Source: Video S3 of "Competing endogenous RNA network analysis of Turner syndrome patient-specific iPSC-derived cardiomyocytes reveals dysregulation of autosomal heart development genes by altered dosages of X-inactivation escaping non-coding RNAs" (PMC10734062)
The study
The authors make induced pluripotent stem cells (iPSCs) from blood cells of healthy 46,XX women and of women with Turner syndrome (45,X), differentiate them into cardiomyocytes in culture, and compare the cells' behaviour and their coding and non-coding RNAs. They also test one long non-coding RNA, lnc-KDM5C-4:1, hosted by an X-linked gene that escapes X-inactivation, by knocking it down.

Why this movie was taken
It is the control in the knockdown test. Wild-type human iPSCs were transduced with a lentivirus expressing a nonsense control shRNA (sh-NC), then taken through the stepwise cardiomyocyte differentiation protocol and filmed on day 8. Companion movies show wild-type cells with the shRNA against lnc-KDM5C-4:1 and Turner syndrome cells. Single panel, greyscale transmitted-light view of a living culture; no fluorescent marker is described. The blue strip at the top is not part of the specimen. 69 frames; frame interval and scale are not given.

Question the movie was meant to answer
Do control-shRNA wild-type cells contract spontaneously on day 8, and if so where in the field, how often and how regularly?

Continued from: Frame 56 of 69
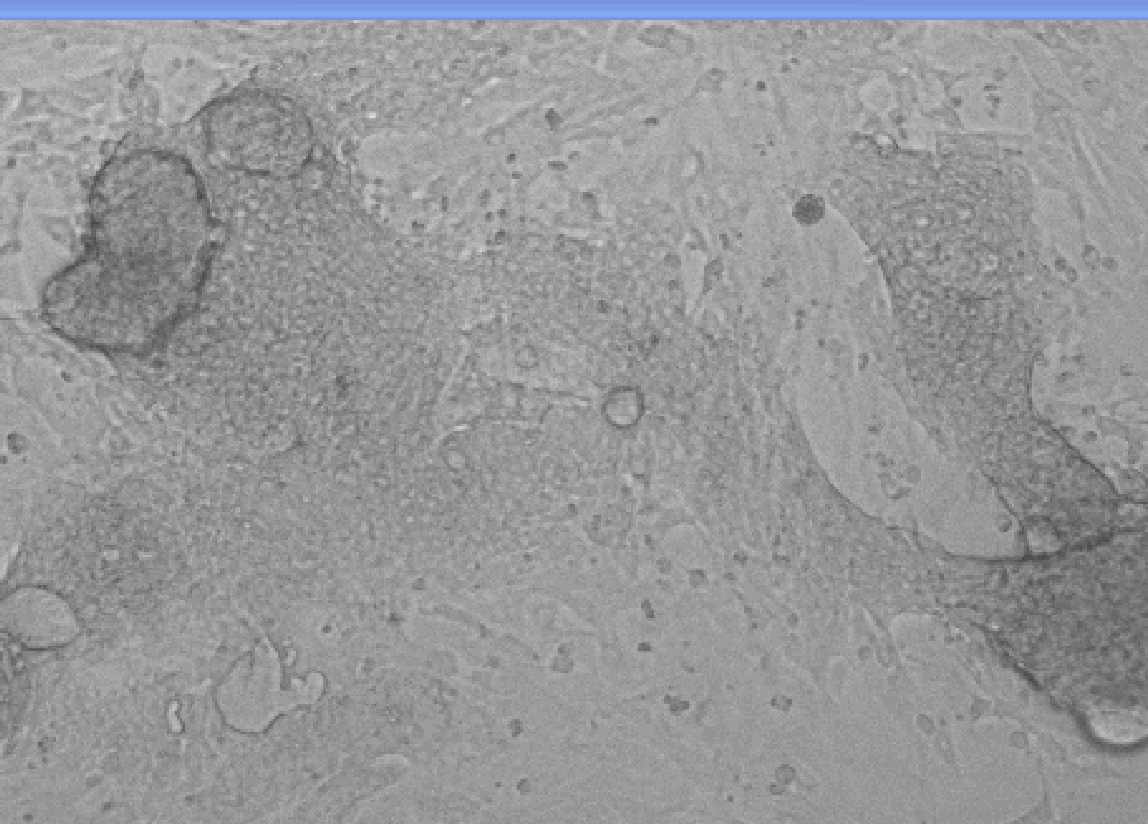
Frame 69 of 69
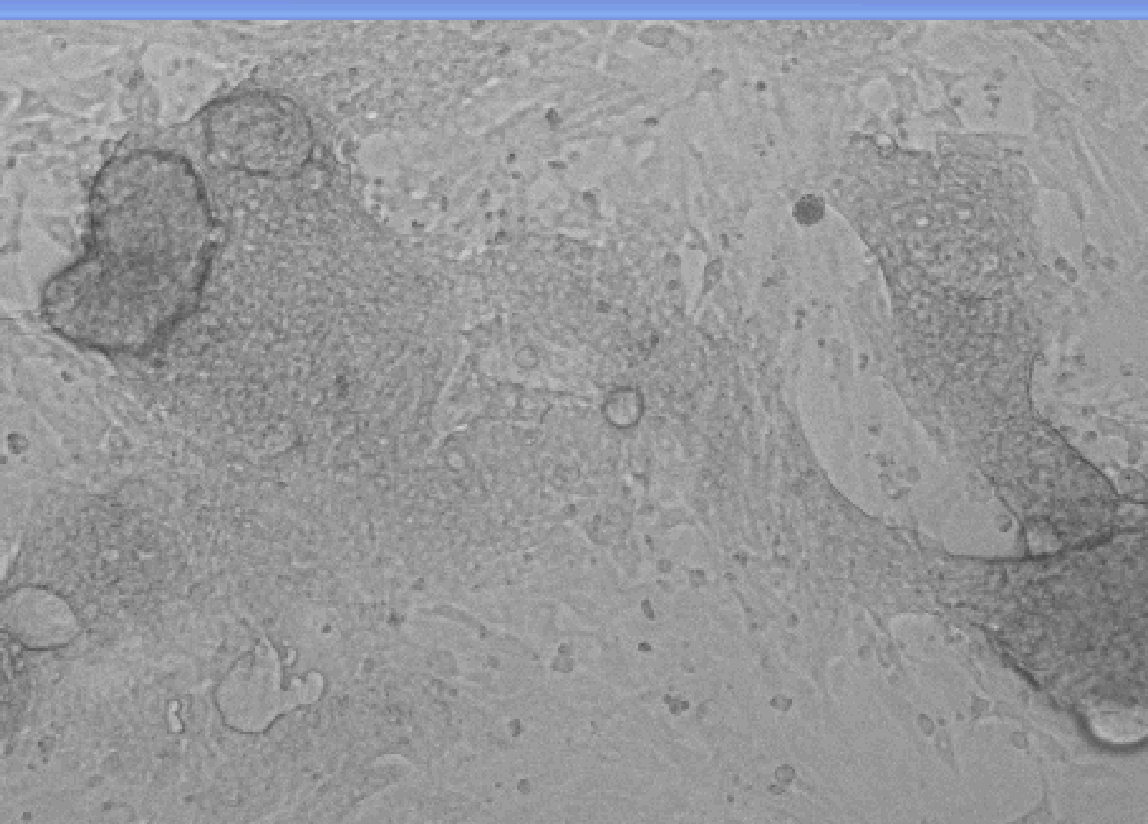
The culture beats twice more, at frames 59–60 and 65–66, and ends the movie relaxed. The order holds: the sheet beside the two-lobed mound shortens first, bringing the small bead at the base of the rounded mound with it, and a frame later the two-lobed mound is pulled toward the sheet and the sheet beyond the long gap reaches its greatest movement. The thick ridge again moves only weakly.

These are the eighth and ninth beats. They follow their predecessors by about 7.4 and 6.1 frames, against about eight for most of the movie, so the rhythm is quickening. A pacemaker reaching threshold sooner would do this, for instance if the dish warms, but nothing here reports the cause. The last contraction is as strong as earlier ones and relaxes just as fully, so the faster rate has not yet cost the tissue force or calcium clearance.

The control cells therefore beat spontaneously, together and fairly regularly across most of the dense tissue, which compression could not imitate because neighbouring patches move in opposite directions. Without a frame interval, beats per minute cannot be given.

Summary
By day 8 the control culture is a mosaic of dense cobblestone sheets, mounds and ridges among flat, spread cells, and most of the dense tissue beats. Nine contractions occur, near frames 4, 12, 21, 29, 36–37, 44–45, 52, 59 and 65–66. Each lasts about two or three frames, moves tissue by at most about 0.3% of the field width and ends in full relaxation, with no contracture. The sheet beside the two-lobed mound leads every beat. The mound is drawn toward that sheet about a frame later, when the sheet beyond the long gap also reaches its greatest movement. Neighbouring patches move toward each other while the thin, flat ground hardly shifts, so this is not stage drift.

In other cardiomyocytes, pacemaker depolarisation opens calcium channels, the sarcoplasmic reticulum releases more calcium, and myosin shortens the sarcomeres until calcium is cleared. Junctions spread excitation and force. Such a cycle probably drives this rhythm, although the movie shows only the motion.

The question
The control-shRNA cells do contract spontaneously on day 8. Where: most of the dense tissue, most strongly the sheet beside the two-lobed mound and the sheet beyond the long gap, with clear movement in the middle of the field and at the mounds. The far thick ridge moves with each beat, but weakly. How often: once every 7.7 frames on average. How regularly: the intervals are about 8.5, 8.1, 8.1, 7.8, 8.0, 7.5, 7.4 and 6.1 frames, so no beat is dropped and the rhythm is fairly even with a late quickening. Beats per minute cannot be given without a frame interval.

The study's movie of wild-type cardiomyocytes (Video S1) also shows brief, fully relaxing beats, about nine frames apart, so the vector and control hairpin have not abolished beating. The two rates cannot be compared without frame intervals, and this movie alone cannot show what knockdown changes.

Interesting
The beats come closer together toward the end. A floating particle crosses the field at a steady pace through the later part of the movie, including the short last interval, which argues against dropped frames, so the quickening is probably real. Warming is one candidate, since higher temperature speeds beating in iPSC-cardiomyocytes [PMC10098744]; ordinary beat-to-beat variability is another. Confidence is moderate for the change, low for the cause. Longer, time-stamped recording at controlled temperature would test it.

The mound-side sheet always leads and the far sheet follows. This fits excitation spreading through gap junctions, but the leading sheet need not hold the pacemaker: in other iPSC-cardiomyocyte sheets an electrical wave spread one way while contraction started at several sites [PMC7511828]. Confidence is high for the order, low for its origin. Fast calcium or voltage imaging would locate the source.

Thickness does not predict movement. The bulky two-lobed mound arrives late and may be towed, and the thick ridge moves little. Their cells may be non-cardiac, poorly coupled, or too stiffly anchored to shorten visibly. Local block of myosin in the sheet, then staining for cardiac troponin T and connexin 43, would separate these.

